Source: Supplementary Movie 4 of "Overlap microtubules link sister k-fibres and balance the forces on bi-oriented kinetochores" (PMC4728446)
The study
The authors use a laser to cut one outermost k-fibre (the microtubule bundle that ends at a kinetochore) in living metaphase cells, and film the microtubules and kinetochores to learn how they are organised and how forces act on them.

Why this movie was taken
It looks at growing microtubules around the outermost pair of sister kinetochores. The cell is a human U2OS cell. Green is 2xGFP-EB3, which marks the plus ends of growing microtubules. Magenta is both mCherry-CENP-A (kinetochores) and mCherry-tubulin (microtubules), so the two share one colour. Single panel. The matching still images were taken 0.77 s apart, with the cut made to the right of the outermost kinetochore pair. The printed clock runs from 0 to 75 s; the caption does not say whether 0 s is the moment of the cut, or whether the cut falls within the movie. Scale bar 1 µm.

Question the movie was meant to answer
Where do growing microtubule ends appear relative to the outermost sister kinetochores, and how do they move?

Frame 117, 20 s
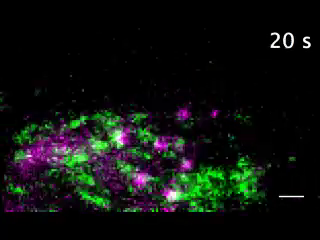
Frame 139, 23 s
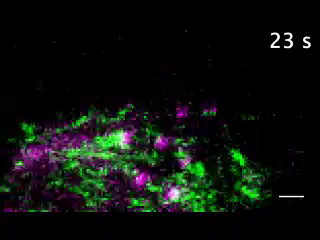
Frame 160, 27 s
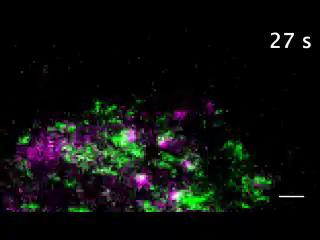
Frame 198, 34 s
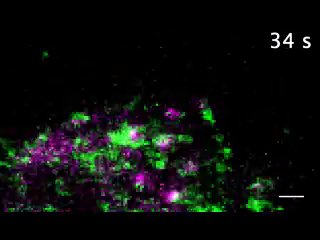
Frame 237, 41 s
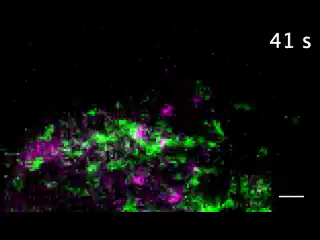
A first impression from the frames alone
The pair travels poleward in runs and pauses, and the pauses coincide with EB3 on the inner sister. Seen: steady drift toward the uncut pole starts soon after the inner sister loses EB3 at 19-20 s. Read by eye, the inner sister hardly moves at about 49-54 s, runs at about 55-60 s, slows at about 60-68 s, then runs again to 75 s. EB3 lies on or against it at about 51-54 s and 62-69 s, and is low during the runs. The notes judged the regained EB3 as brief and as not pushing the pair back; on this reading it may mark a stall instead. Inference: a few growing ends in a mostly shortening k-fibre brake it, so the balance of ends sets velocity. This would refine the summary's view that EB3 load does not predict movement: it might fail between kinetochores but hold within one over time. Some EB3 may belong to passing ends, and only two or three cycles are present.

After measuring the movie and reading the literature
Chromosome pauses do not follow growing-end signal
In one cell with one cut fibre, the chromosome pair moved toward the remaining pole at an uneven speed, but the growing-microtubule marker at its leading kinetochore did not predict when it slowed; a weak link cannot be excluded.

In this cell the k-fibre on one side of the outermost chromosome pair was cut, and the pair travelled toward the other pole. The first reader thought it moved in runs and pauses, and that pauses fell when EB3, a mark of growing microtubule ends, sat on the inner kinetochore, as if a few growing ends braked a shortening fibre. Everything here rests on one pair; no other movie of the paper carries EB3, so repetition is untestable.

I separated the file into its 100 real images, fitted both sisters and measured EB3 on and beside the inner one. The uneven movement is real but modest. Speed averages 2.1 µm/min from 20 s on and varies more than tracking noise predicts, also after subtracting the motion of deeper kinetochores. Both sisters share the run at 54-60 s, the slow-down at 60-68 s and the last run. All five deeper kinetochores tracked also move unevenly.

The link with EB3 does not hold up. Two of the three windows with high EB3 are slow, as the reader saw, and the last fast run starts as EB3 falls. But three of the four speed minima after 20 s have almost no EB3, and speed is average or higher when EB3 peaks at 66-71 s. Across eleven windows the rank correlation is 0.15, p=0.65; point by point it is near zero or positive. Simulations show that a brake halving the speed would usually be detected, but one of 30% would be missed half the time. Poleward drift also starts before EB3 leaves the sister.

Some results cut the other way. In the EB3-free slow-down at 42-49 s the outer sister kept moving and drift subtraction raises the inner speed to 1.1; the lowest drift-subtracted minimum, at 63 s, does have EB3; and drift-subtracted correlation is slightly negative in wider boxes. A weak brake therefore stays possible. EB3 in the bundle beneath the sister looked related to slowing, but fails once all positions are allowed for.

What causes the uneven speed is not tested. The 60-68 s pause is partly a change of direction, as the outer sister moves inward then.

The source paper uses the movie to count comets. The proposed test was done in uncut cells: in 850 tracks EB3 did not correlate with kinetochore speed, and EB3 bursts on poleward-moving kinetochores did not change run speed (PMC4457160). This pair agrees with that. Interest is low.

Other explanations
1. A few growing ends brake the k-fibre (the finding), about 15%, nearly all for a weak brake. For: slow in 2 of 3 high-EB3 windows, and the last run follows EB3 loss. Against: 3 of 4 minima lack EB3; no negative correlation in raw or drift-subtracted windows; a full stall on EB3 would have been seen.
2. EB3 in the bundle just beneath the sister (0.24-0.56 µm inward) goes with slowing, about 8%. For: r = -0.17 to -0.75 there. Against: picked after looking; max-statistic p over the grid of positions 0.31-0.71; a deeper kinetochore pair lies just inward of the sister at that time.
3. Pauses are tracking noise or drift only, about 5%. For: short windows have errors of 0.6-1.4 µm/min and the 26-30 s reversal disappears with other trackers; drift subtraction changes several minima. Against: excess scatter p=0.004 and 0.025; the two sisters agree after 54 s.
Display, bleaching, compression: overall brightness falls through the movie and codec keyframes recur; real images were separated and two colour weightings gave the same centres (median difference 0.12-0.23 px).

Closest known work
PMC4457160 (opened): eGFP-EB3 quantified at single metaphase kinetochores. K-fibres hold a mixture of growing and shortening ends; EB3 bursts of 2-6 s also occur on poleward-moving kinetochores; run speed is unaffected by poleward bursts (P=0.88) and EB3 intensity does not correlate with speed (850 tracks, P=0.53). Same: EB3 within one kinetochore over time against its speed. Different: uncut oscillating pairs, 2 s sampling. What is left as new here is only that one freed pair after a cut behaves the same way.
PMC4728446 (source, opened): same movie; does not compare EB3 with speed.
PMC10752587 (not opened, abstract): mechanical coupling of growing microtubule pairs in vitro; related in idea only.
PMC9364240, PMC7924949 (not opened, abstracts): bridging-fibre flux and chromosome alignment; no EB3-speed pairing in the abstract.

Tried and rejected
The box beneath the sister looked significant with simple shift tests (p near 0); a max-statistic over all positions removed this (p 0.31-0.71). An apparent reversal at 26-30 s was dropped because other trackers give about zero. Four pole guesses, pair mid-point, sister-axis projection, drift subtraction, three smoothing widths and three EB3 boxes gave no significant negative relation at the sister. Lags of -8 to +8 images gave no clear negative peak. The shift test is liberal (9-15% false positives at zero effect), so it did not hide a link by being strict.

